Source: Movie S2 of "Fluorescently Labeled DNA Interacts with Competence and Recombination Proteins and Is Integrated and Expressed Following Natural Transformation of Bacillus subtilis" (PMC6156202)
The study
The authors give competent B. subtilis DNA carrying covalently attached fluorescent dyes and follow the cells by microscopy, partly in a microfluidic device (CellASIC ONIX plate, 37°C) in which the medium can be changed during filming.

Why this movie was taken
It is the control to which no DNA was added. The cells are B. subtilis 168 with a xylose-inducible extra copy of the competence regulator gene comK (amyE::Pxyl-comK) and were not given a resistance cassette. Single phase-contrast panel, no fluorescence; cells appear dark. 100× oil lens, 640 by 640 pixels, 0.0643 µm per pixel (field about 41 µm). Standard medium sequence: 2 h in filtered culture supernatant, 10 min in fresh medium with DNase I, 1 h in fresh medium, then about 16 h in fresh medium with antibiotic (erythromycin in the matching figure), which is added at 3 h 10 min. The file has 73 frames; the frame interval is not stated for this movie, and no clock or scale bar is visible in the first and last frames.

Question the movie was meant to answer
How do cells that received no DNA behave in the device before and after the antibiotic is added?

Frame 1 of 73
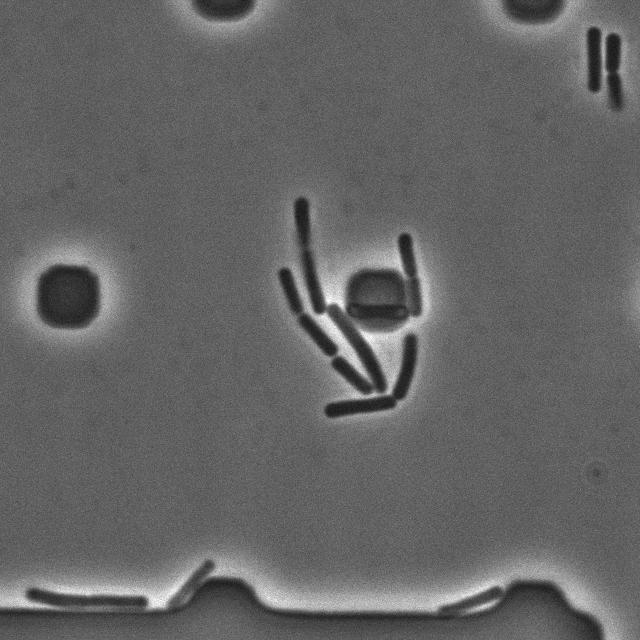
These are Bacillus subtilis rods held in a shallow microfluidic chamber, where the medium can be exchanged while individual lineages are followed. In this species, ComK switches on the competence genes: a pilus and surface receptor capture DNA, the ComEC channel passes one strand inward, and RecA pairs it with the chromosome. Here a xylose-inducible extra comK copy is meant to push more cells into that state, but no DNA is supplied, so the uptake machinery has nothing to import from the medium and the cells should gain no resistance gene. Erythromycin, the drug in the matching figure, blocks the ribosome's exit tunnel; the control therefore asks whether untransformed cells can grow in fresh medium and then stop under the drug.

At the start, presumably in spent culture supernatant, the population is sparse and looks intact: about eighteen rods, mostly 3–5 µm long, with no clear ghosts or bright spores. Most are phase-dark; two lying against the chamber wall look paler, and one is pinned beneath the central pillar. Several lie end to end with constrictions or gaps between them, showing that division has been completed or nearly so while sister cells remain close. The longer rods may be undivided cells or chains with unresolved septa. Phase contrast cannot identify which cells are competent, and one frame cannot show whether they are growing.

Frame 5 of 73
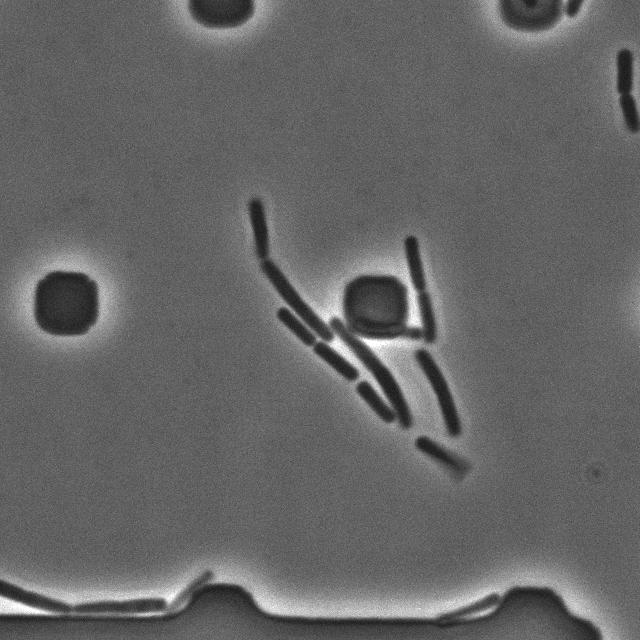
The population is growing and dividing, but unevenly. The curved rod beside the central pillar lengthens by roughly a third, from about 6 to 8 µm, or 8–9% per frame over this and the preceding steps. In the neighbouring chain below the pillar, the outer rod elongates from about 4.5 to 6.6 µm, constricts near its middle and resolves into two cells by frame 4, consistent with FtsZ-driven septation; this chain then swings outward, leaving its far end out of focus or partly lost. The long rod by the chamber wall also grows and now has a clear joint.

The three short rods in a row hardly lengthen while their neighbours do, and the two slanted rods at the wall also look static. In other work, ComK-driven competent cells pause elongation and division (PMC4474612), so these may be competent, but phase contrast cannot distinguish that from slow or starved cells.

If frames are 15 min apart, as in companion movies of this study, about an hour has passed, still in spent supernatant, where modest growth would be expected. One upper rod disappears without a visible ghost, so it was probably carried off by flow rather than lysed.

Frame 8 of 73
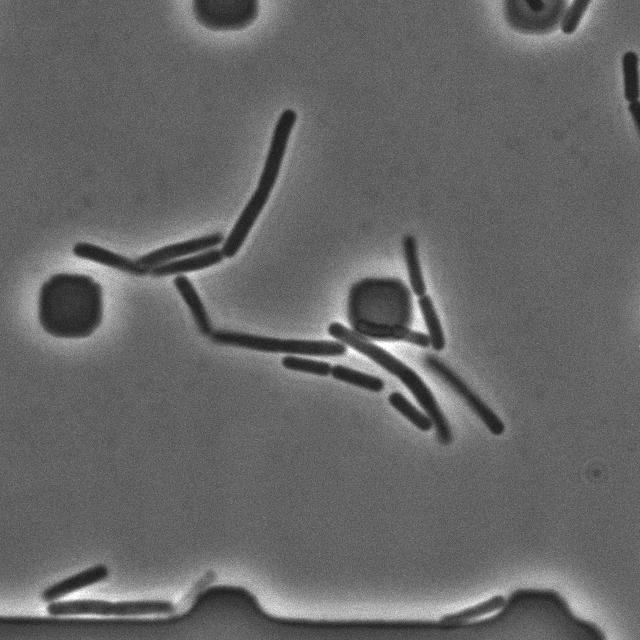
Growth is splitting into two classes within the same medium. The long rod in the left-hand chain lengthens by about a third and the curved rod beside the pillar by about 30%, with no completed division evident in either, so they are adding wall and mass ahead of septation. The rod pinned beneath the pillar also grows, pushing one end out past the pillar's edge, and by frames 7–8 rounded poles appear along it, so it has probably divided in place.

The three short rods still hardly lengthen, and neither does the short cell end to end with the growing long rod. Such close neighbours bathed in the same liquid make local starvation a poor explanation and favour a difference in cell state. ComK-driven arrest is one candidate, but dormancy or damage would look the same. One static wall rod pales in place to a faint outline, either losing its contents or tilting out of focus.

The chain above, including its long rod, drifted in rather than arising by division, and another rod later settles beside it. The blurred cell at the lower right lifts out of focus and is lost. These exchanges support flow as the cause of abrupt disappearances, and make simple cell counts an unreliable measure of growth.

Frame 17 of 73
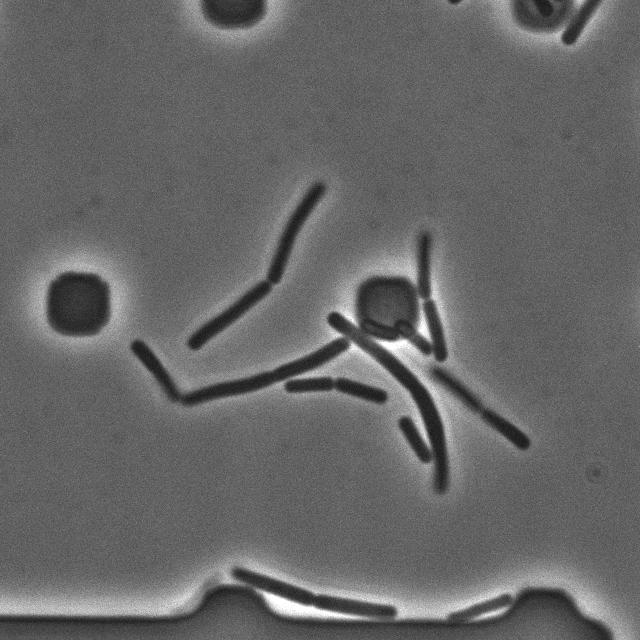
Growth slows abruptly just after frame 8, and the active cells turn part of their added length into division. The curved rod had been gaining about 9% per frame; it drops to about 4%, bottoms near 2% around frames 11–14 and recovers to about 3% by frame 17. The left-hand chain's long cell slows at the same step. At 15 min per frame, as in companion movies, this falls at the change from spent supernatant to fresh medium near frame 9, well before the antibiotic is due between frames 13 and 14, and nothing slows further then. The drug is therefore an unlikely cause of the first slowdown; the medium change or the forced competence programme are candidates, unless frame spacing is uneven.

The long upper rod lengthens by about a third while its bend sharpens into a gap, leaving two daughters end to end, and the rod below the pillar also constricts into two. The curved rod and the left-hand long cell each gain roughly 30% without separating, though the latter shows a faint midcell joint. Beneath the pillar, the pinned cell's two daughters lengthen and begin to overlap.

The three short rods do not lengthen at all, strengthening the case for a stable arrested state. The short cell in the left-hand chain grows slightly, so it is slow rather than arrested. Several rods leave without ghosts, consistent with flow.

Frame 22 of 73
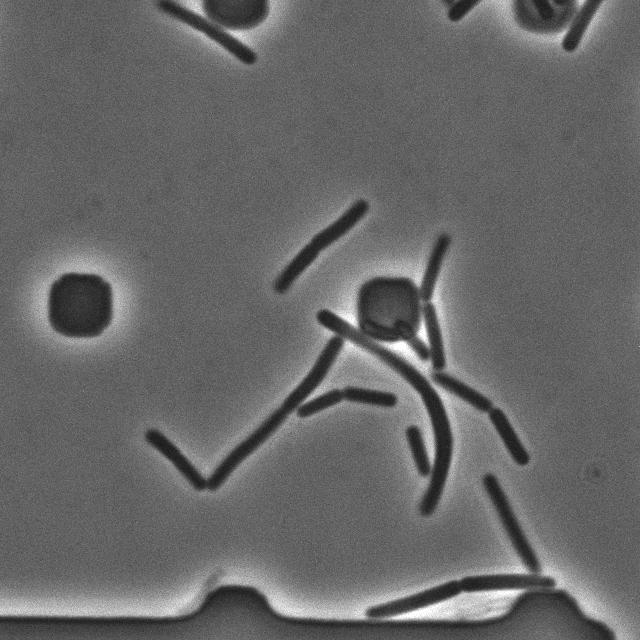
One cell dies: a static rod wedged at the wall bump lyses in place. It is still a grey, well-outlined rod at frame 18, has lost most of its contrast by frame 19 and by frame 20 is only faint streaks where it lay, in focus and unmoved, so its contents escaped within about one or two frames. At 15 min per frame this is roughly an hour after the antibiotic was due, but one non-growing cell cannot show that the drug killed it; in other work forced ComK expression also costs viability (PMC12403567).

The growing cells are still adding wall. The curved rod gains nearly 20%, the left-hand long cell about 13%, the wall doublet a similar amount and the left-hand rod's short partner somewhat less. The curved rod's rate, about 3–4% per frame, is no lower than before the expected drug addition, so no arrest marks the drug's arrival.

In the upper pair, both cells gain slightly and the upper one develops a midcell kink, probably a new septum. These sisters then part abruptly: one remains, rotated, while the rod newly lodged by the wall matches the other's length and may be it. The pair below the pillar now bends sharply at its gap, supporting completed division. The three short rods again show no growth.

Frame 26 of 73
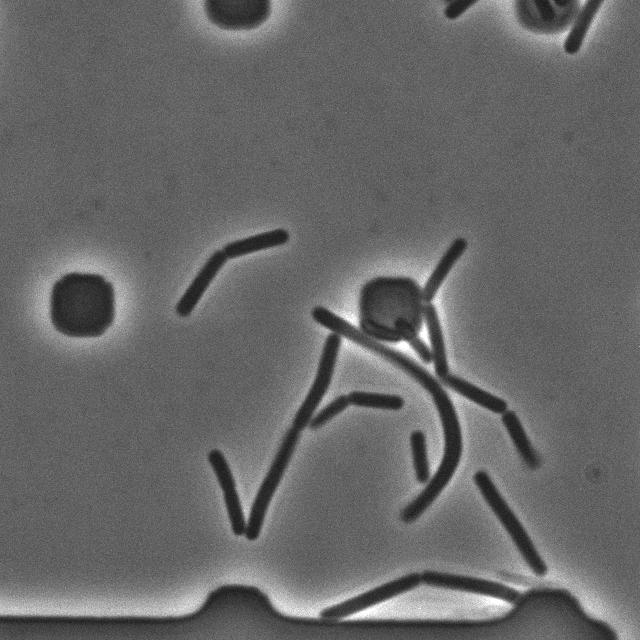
The growing cells are still adding wall slowly, without accelerating or stopping. The curved rod, both cells of the left-hand chain and the rod near the wall doublet each gain roughly 10–15%, and the doublet lengthens slightly. The remaining upper cell gains about as much and bends sharply at its earlier kink, exposing a narrow gap, so that septum has probably been completed and split. It swings with one end unsteady before resettling; the detached rod by the upper pillar vanishes abruptly, as expected for removal by flow.

The three short rods still do not grow. The pair beside the pillar lengthens only modestly and the pair below it barely changes, so recent division does not guarantee renewed growth.

The pale outline of the second static wall rod leaves its place at frame 23, and a similar ghost rod appears over the next bump in that frame and stays hooked there, so it is probably the same empty envelope, carried by flow.

At about 3–4% per frame, the curved rod grows as it did before the expected drug addition and far below its 9% before frame 8. The slowdown thus began too early for the drug to explain it alone; any inhibition by the drug has added no visible step.

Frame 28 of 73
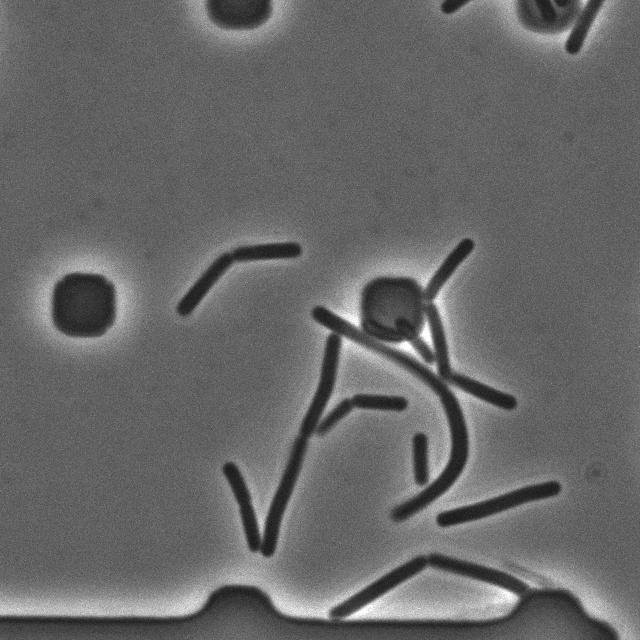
The population stays in slow, steady elongation, with no sign of arrest or recovery. The curved rod, the upper pair, the left-hand chain's long cell and the rod near the wall each gain about 3–6% over two frames, close to the rate over the previous interval. At about 15 min per frame, that means a doubling time of roughly 6–7 h. A drug that leaves a little ribosome activity could permit this, but cells were already growing about this slowly before it was due, so nutrient limitation or the forced competence programme could look the same.

The pair below the pillar finally parts. Its outer daughter, already partly out of focus, is gone in the next frame with no ghost, so wall hydrolases had probably cut most of their shared wall and flow did the rest. The curved rod bows further outward, as expected for a cell lengthening while held at one end, though flow also swings the rod near the wall.

No cell completes a new septum. The three short rods remain unchanged in length but phase-dark, consistent with arrested, intact cells.

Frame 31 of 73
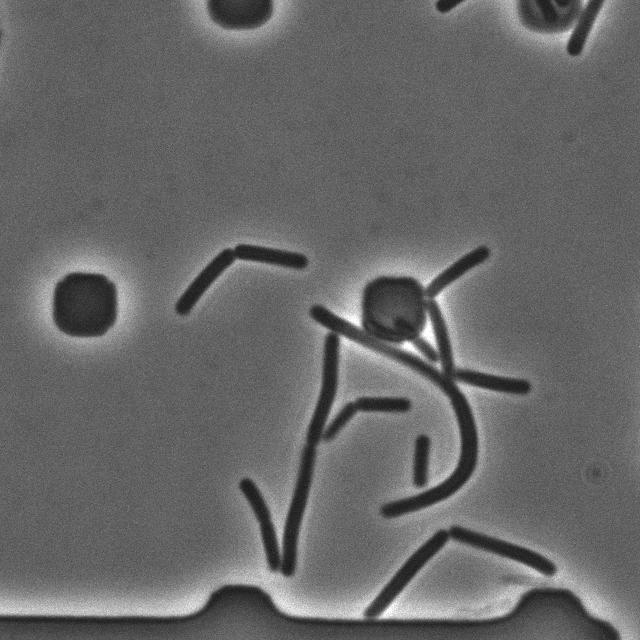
Slow elongation continues, and the growing cells are becoming filaments rather than dividing. The curved rod gains about 9% and is now around 22 µm long with no visible constriction; the left-hand chain's long cell and the upper pair gain about 5–7%, its short partner and the wall doublet less. Wall synthesis is therefore outpacing cell separation. Partial ribosome inhibition could delay septation, but so could the induced comK: in other work, forced ComK expression blocks division and roughly doubles mean cell length in 3 h (PMC12403567). Unseen septa could also make the curved rod a chain.

The cells beside the pillar also lengthen while swinging outward, although partial overlap limits precision.

The three short rods still do not grow and remain intact, reinforcing two stable classes. The lone rod above the wall doublet disappears in the same step that the doublet's outer end lifts away from the bump. With blurred material passing nearby, flow is likelier than lysis. No cell completes a new division.

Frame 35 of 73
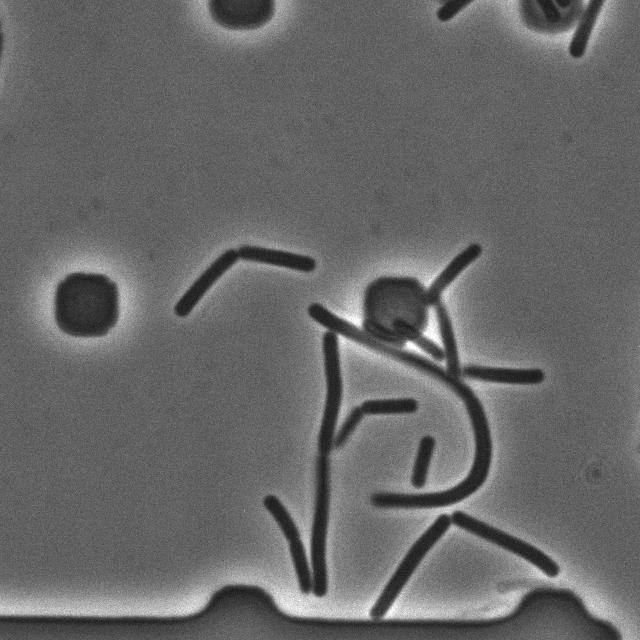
The growing cells are still making wall without forming visible new divisions, about 5 h after the expected drug change if frames are 15 min apart. The curved filament is the fastest, gaining roughly 10% over four frames and bowing into a hook as its free part moves outward while its other end stays lodged by the pillar. The left-hand chain's long cell and its partner gain about 7%, the wall doublet and the upper pair about 5%. Protein synthesis cannot be fully blocked, since sustained elongation needs new envelope proteins.

The pair beside the pillar, joined since the first frame, loses its junction: by frame 33 their facing poles overlap, so they have probably parted and are starting to grow past each other. This is an old division finishing, not a new one.

The left-hand long cell now bends at its faint midcell joint, so it is probably two cells sharing an unsplit septum. This weakens my description of it as a filament: separation, rather than septation, may be lagging there. The curved rod still shows no joint.

The three short rods remain intact and unlengthened. A long, blurred cell or chain passes through briefly, showing that flow still carries in outside material. No lysis is evident.

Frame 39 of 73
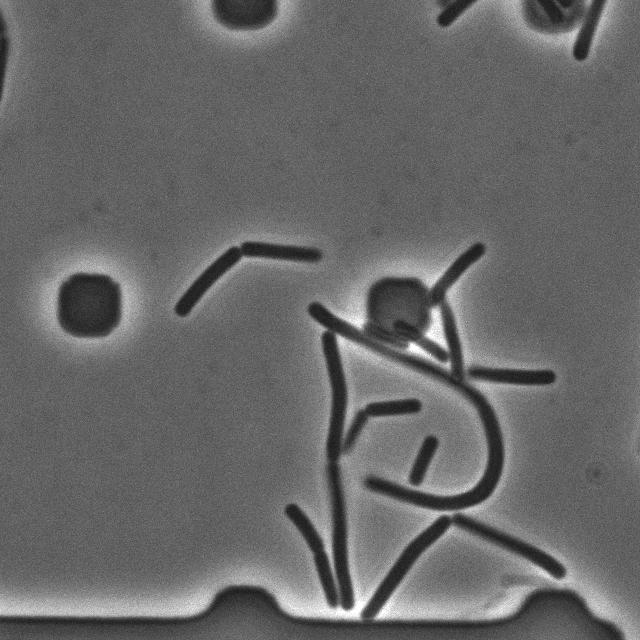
The growing cells keep elongating slowly, about 9.5 h into the run if frames are 15 min apart. That is roughly 6 h after drug addition, so growth this sustained means protein synthesis is not abolished, though I cannot confirm the drug or its concentration here. The curved filament gains about 9%, reaching roughly 26 µm, and still shows no joint; its lodged end stays put while its bend pushes outward and its free end turns inward.

In the left-hand chain, the long cell's midcell joint sharpens, and its shorter partner, up about 6–8%, now shows a kink there too, so septa have probably formed but await wall cleavage. The wall doublet gains about 7%. The upper pair gains only about 4%, or 1% per frame, about half its rate before frame 31, so it is slowing while the filament is not; its far cell merely swings back and forth on a flexible junction, as flow would cause.

Beneath the central pillar, the trapped sisters slide apart as they lengthen, one of them emerging from under the pillar's edge.

The three short rods remain dark, intact and unlengthened, consistent with lasting arrest. No cell lyses.

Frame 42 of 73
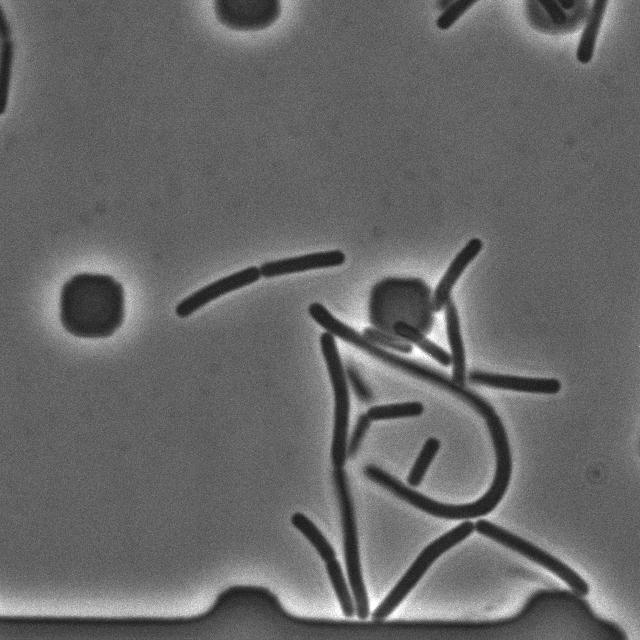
The growing cells continue slow elongation with no further loss of pace in the filament. It gains about 6–7% over three frames, to roughly 28 µm, which is the same 0.55–0.6 µm per frame it has added since about frame 18. Length is therefore being added at a nearly fixed rate rather than in proportion to the cell, as if a limited synthetic capacity, not the amount of wall, sets the pace. The upper pair, wall doublet and left-hand chain add roughly 3–5%.

No tracked cell forms a clear new gap, but the pair beside the pillar have clearly parted, since their inner ends now slide past each other. The wall doublet is pushed outward as it lengthens, opening the gap between its cells, and its inner cell now bends more sharply near the middle, perhaps at a new septum or simply under compression against the wall. The long left-hand cell also angles further at its joint, supporting two cells with an incompletely split wall. The upper pair straightens on its flexible junction.

The three short rods remain intact and unlengthened. A blurred short rod beside them appears within a single frame, too abruptly for growth, so flow or a focus shift probably brought it in.

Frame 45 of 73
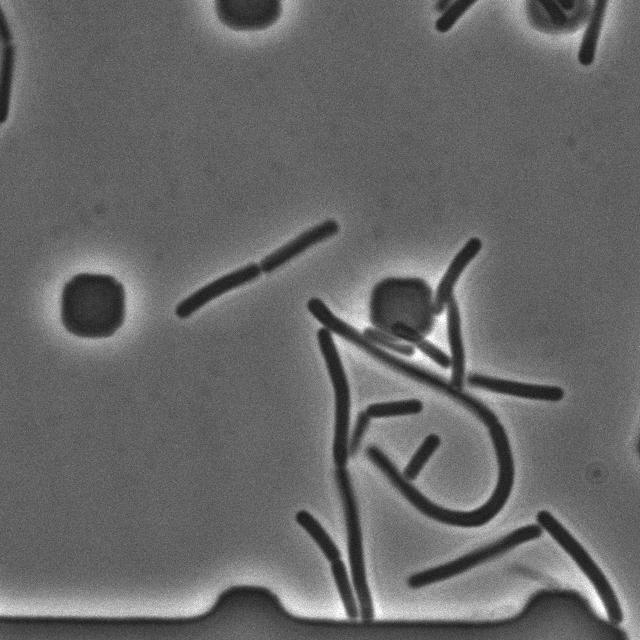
The wall doublet had been acting as a loaded strut: its cells kept making wall while wedged between the chamber wall and the curved filament, and it has now slipped free. Through frame 44 its inner cell stays bent; in the next step that cell's end leaves the wall, the cell nearly straightens, and its sister slides past the bump, bowing. This favours elastic bending under compression over the new septum I suggested, with growth or flow the likely trigger. The sisters stay close at a sharply angled junction.

The doublet, curved filament and rod beside the pillar gain roughly 4–5%, arguing against any marked further decline in growth; the upper pair gains only 1–2%, close to measurement error. No division completes.

The filament's inward-turning end meets one of the three short rods and tilts it, yet all three remain unlengthened and intact. The blurred rod beside them is gone by frame 44 without a ghost, supporting transient passage.

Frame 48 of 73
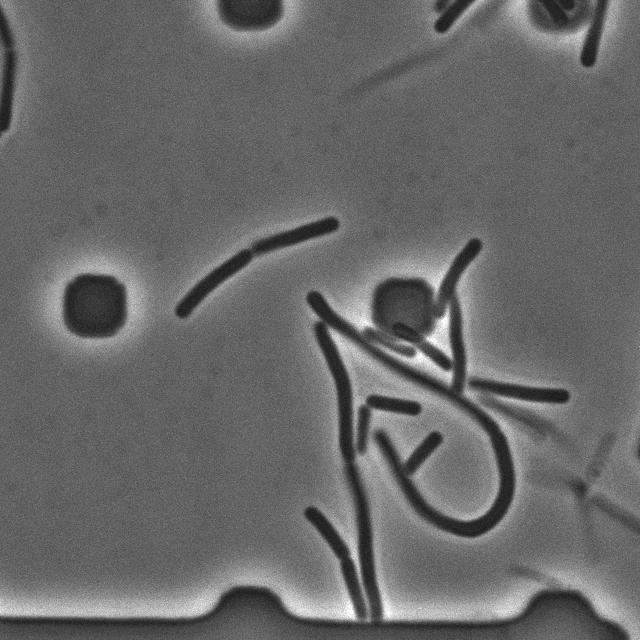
The wall doublet, once freed from compression, is lost to flow in a single step. Both sisters are gone by frame 46 with no ghost or shrinking body, which favours wash-out over lysis; the short blurred rod then at the bump may be a remnant or a passing cell. A rod beside the pillar appears and is gone one frame later, and blurred cells cross at the end, so the chamber keeps exchanging material.

The remaining growing cells continue slow wall synthesis. The curved filament, the rod beside the pillar and the left-hand chain's short partner gain roughly 5%, its long cell pair and the upper pair about 2–4%. No separation completes among them. The upper pair's far cell dims, then regains contrast as it swings on its junction, so it tilted out of focus rather than dying.

The filament's lengthening free arm turns upward among the three short rods. They shift or pivot but remain intact and unlengthened, so contact has not ended their arrest.

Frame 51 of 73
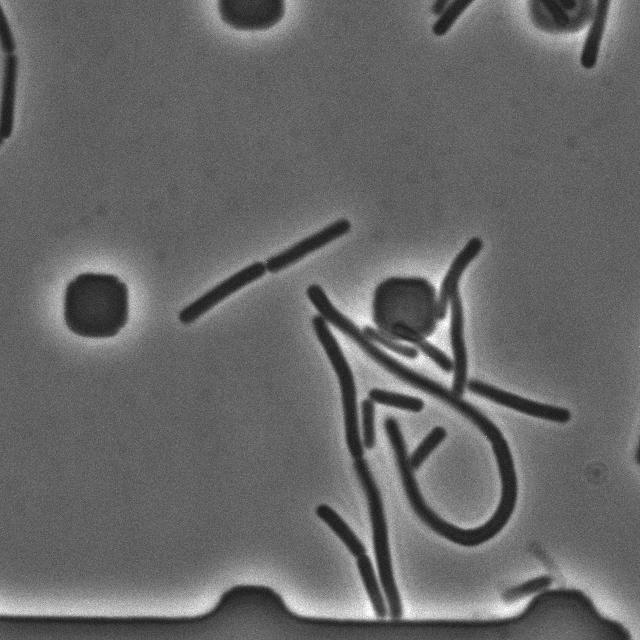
The growing cells keep adding wall at the same slow pace while their sister-cell junctions become better defined. The curved filament gains about 4%, to roughly 33 µm, still without a visible joint. Since frame 31 its growth implies a doubling time of roughly 8–9 h at 15 min per frame, so any drug present has not stopped envelope growth; whether it is slowing it cannot be told, because the slow growth began before the drug was due. Its loop broadens as its free tip pushes further among the short rods, as expected if wall is inserted along the sides rather than at the tip.

The rod beside the pillar gains about 5%, and the upper pair and the left-hand chain's short partner about 3%. Gaps sharpen in the upper pair and that partner, probably because hydrolases are cutting shared septal wall, though pivoting in flow could also open them. No sisters part.

The three short rods are nudged but remain intact and unlengthened. A blurred rod arrives abruptly at the wall bump, too suddenly for growth.

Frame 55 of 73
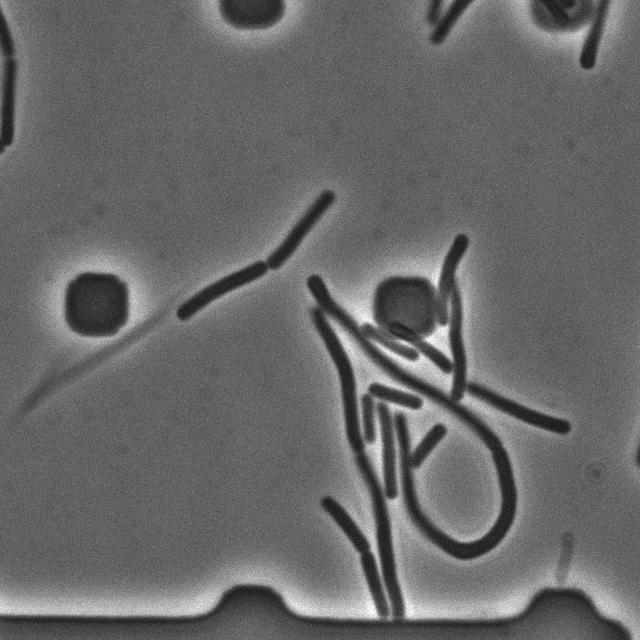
The growing cells are still inserting wall at the slow rate noted before, and the long filament may be starting to partition. The filament gains roughly 5%, pushing its lodged end outward and its loop toward the chamber wall. A slight corner appears on the loop's outer flank and persists over successive frames. It may be a new septum, which would make the filament a chain with cross-walls, but local bending could look the same. The rod beside the pillar gains about 5–7%, and the left-hand chain's long pair and short partner about 3–4%. The upper pair's far cell mainly pivots on its junction. No sisters part.

The rod about 6 µm long between the filament's tip and the chain arrives in a single step while its neighbours lose no length, so flow delivered it. Long blurred cells or chains also pass, suggesting that elongation with poor separation is not limited to this cluster. The three short rods remain intact and unlengthened.

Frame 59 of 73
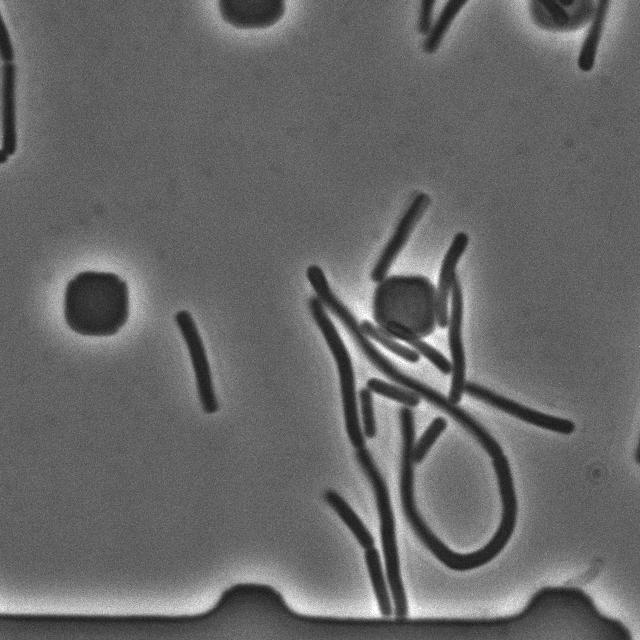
The upper pair finally separates: between frames 55 and 56 the far cell leaves its pinned sister, and a rod of matching length, about 6 µm, lodges against the central pillar, so it is probably that cell. The pinned cell swings round but stays dark and equally long. Their gap was first clear near frame 26, so the last shared wall took roughly 30 frames to give way, about 7.5 h at 15 min per frame. Hydrolases had probably thinned that wall; a long blurred cell or chain touching the pinned cell at frame 55 suggests that flow or a collision snapped the remainder. This makes it a late separation rather than a new division.

The filament still lengthens by a few percent, and the corner on its loop persists as a small notch, strengthening the case for a septum there. The rod beside the pillar gains about 5%, the left-hand chain 2–3%. The flow-delivered rod near the filament's tip is gone by frame 56 with no ghost, consistent with wash-out. The three short rods remain intact and unlengthened.

